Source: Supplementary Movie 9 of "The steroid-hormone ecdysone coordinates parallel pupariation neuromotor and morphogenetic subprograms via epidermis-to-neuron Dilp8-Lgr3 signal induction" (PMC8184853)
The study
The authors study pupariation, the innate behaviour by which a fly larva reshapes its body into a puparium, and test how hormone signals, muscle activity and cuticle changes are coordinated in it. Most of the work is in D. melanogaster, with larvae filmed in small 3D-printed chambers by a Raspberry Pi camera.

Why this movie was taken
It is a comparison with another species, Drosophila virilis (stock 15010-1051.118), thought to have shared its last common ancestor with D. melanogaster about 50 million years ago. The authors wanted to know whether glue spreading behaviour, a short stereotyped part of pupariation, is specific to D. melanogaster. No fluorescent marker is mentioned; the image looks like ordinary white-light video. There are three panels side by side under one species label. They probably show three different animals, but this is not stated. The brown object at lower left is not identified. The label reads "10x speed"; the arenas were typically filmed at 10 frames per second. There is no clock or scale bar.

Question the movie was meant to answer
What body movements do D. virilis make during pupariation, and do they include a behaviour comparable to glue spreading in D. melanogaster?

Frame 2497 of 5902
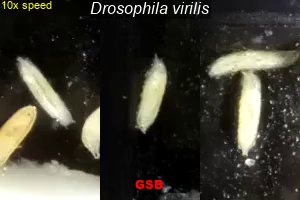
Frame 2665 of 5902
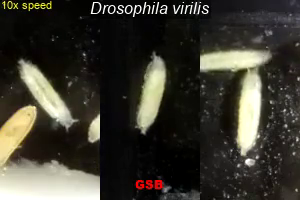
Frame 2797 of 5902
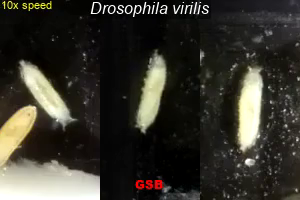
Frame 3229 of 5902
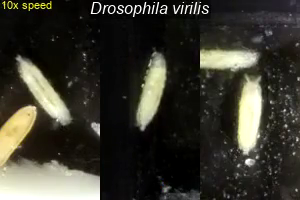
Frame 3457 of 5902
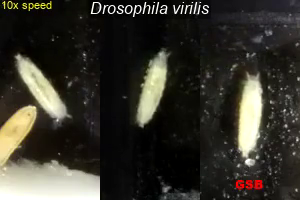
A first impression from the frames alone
A segmentally spaced row of shiny beads appears around GSB onset and persists. Seen: a single shiny spot grows just before the label, beads line the front flank during the waves, and they remain until the end, later reaching farther back along the same flank. The spacing looks about one bead per lobe. Inference: these could be glue moved along the body edge and held between segment folds, or ventral creeping welts seen in profile with wet highlights. Their onset at the scored behaviour is what makes them a candidate readout of glue, which is otherwise not identified.

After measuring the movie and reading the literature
Segment bumps turn shiny around glue spreading
In one of three Drosophila virilis larvae filmed, bumps along one side, most of which were there before, stand out more and turn shiny from the front to mid-body around the time of glue spreading, which fits wet glue but was not tested with any glue marker.

No glue marker was used in this film, so whether the bright beads are glue is untested. The one test that could be run, whether beads travel, came out against moving glue beads.

A fly larva about to become a pupa spits out liquid glue and works it backward along its belly with waves of contraction. In 1 of the 3 Drosophila virilis larvae, the middle one, a bright row on the left flank is real. Its front zone goes from almost no highlights to about a quarter of the edge late in the labelled behaviour (2501-3151) and stays so. Mid-body follows mainly after the label, and the rear half does not gain. Brightness of body and background is steady.

Most of the row is not new. Four outline bumps are present before and after at places that agree within about 3% of body length. The search window was only about 4%, and the frontmost bumps did not match, so beads nearest the head could be new. The outline deepens from about frame 2301, before the label, and goes on deepening long after it. Both point to contraction and body tone. The first spot, at 2471-2491, fades and bright spots return later.

The shine stays open. Its front-to-middle order and persistence fit glue settling on bumps; steeper folds or a slight roll of the body could look similar. The right flank changes too, though much less.

Outline sharpening is seen in 2 of 3 larvae; in the right one it comes mainly after the label. The left could not be judged on its debris side. Of 5 other movies, 1 repeats it in part: in Movie 10 a D. melanogaster larva has teeth before its second label and stronger ones around it. The other 4 are fluorescence films. Shine was measured only in the middle larva.

The source paper uses this film to say the behaviour is conserved. I viewed Fig. 5 and searched two supplements by keyword; supplementary figures were not viewed. The nearest paper, on D. melanogaster, shows glue streaming up each segment at fixed cuticle features. What is left as new is the live, unlabelled look of this in one D. virilis larva; searches covered open papers only.

My reading: mostly pre-existing bumps sharpened by contraction, likely; glue adding to the shine, slightly under even odds. A glue stain, cross-polarised light, and animals that cannot release glue would settle it.

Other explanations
(a) Body wall alone: contraction and later body tone steepen the folds, which catch the light; no glue. For: roughness rises before and long after the label, first spot comes and goes. Against: nothing decisive. 0.45. (b) Glue beads that travel between folds: against, 4 bumps stay within about 3%; but the window of about 4% would miss large moves and the frontmost beads were not matched. 0.1. (c) Slight body roll that brings another profile into view: for, one spiracle horn becomes two after about 3081, and right-flank front bulge falls from 0.47 to 0.25-0.36 px, though another roughness measure is flat. 0.25 as contributor. (d) Exposure, compression or splice: against, steady brightness and a change mainly on one flank. 0.03. Shares overlap and do not sum to 1.

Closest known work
Nearest, opened: PMC11059401. D. melanogaster Sgs3-GFP glue streams up the side of each abdominal segment through 'bidentia' around tubercles during pupariation peristalsis. Same: one repeated lateral glue mark per segment, at a fixed cuticle site, linked to the same behaviour. Differs: species, fluorescent label, fixed puparia rather than live film. Left as new: only the live, unlabelled appearance of shine on such bumps in one D. virilis larva, with its front-to-middle order. PMC9409817 (opened): glue flows into cuticle folds as the larva moves; D. virilis shows the same behaviours, citing the source. PMC8184853 (opened, source). PMC6352337 (opened): D. virilis glue genes.

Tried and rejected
Bright-spot counts did not separate before from after well (left 8.9-10.7 before, 11.8-12.9 after 3152; right 13.9 to 10.6-12.5) and include interior texture. Edge peak brightness against the interior was noisy. The right flank is not wholly unchanged: its front highlight variation rises from 6.8-7.4 to 8.2-10.6, against 4.4-5.2 to 17.5-19.5 on the left, and its front bulge falls by one measure. Rear-left bulge rises late too (0.42 to 0.60 after 4401). Per-position bulge tracks jump because of alignment. The left larva carries a grey patch from frame 1, so a glue blob there could not be judged. A rolled-template null was computed but never printed and is not used. No tool calls remained for a shine measurement on the right larva or on Movie 10.

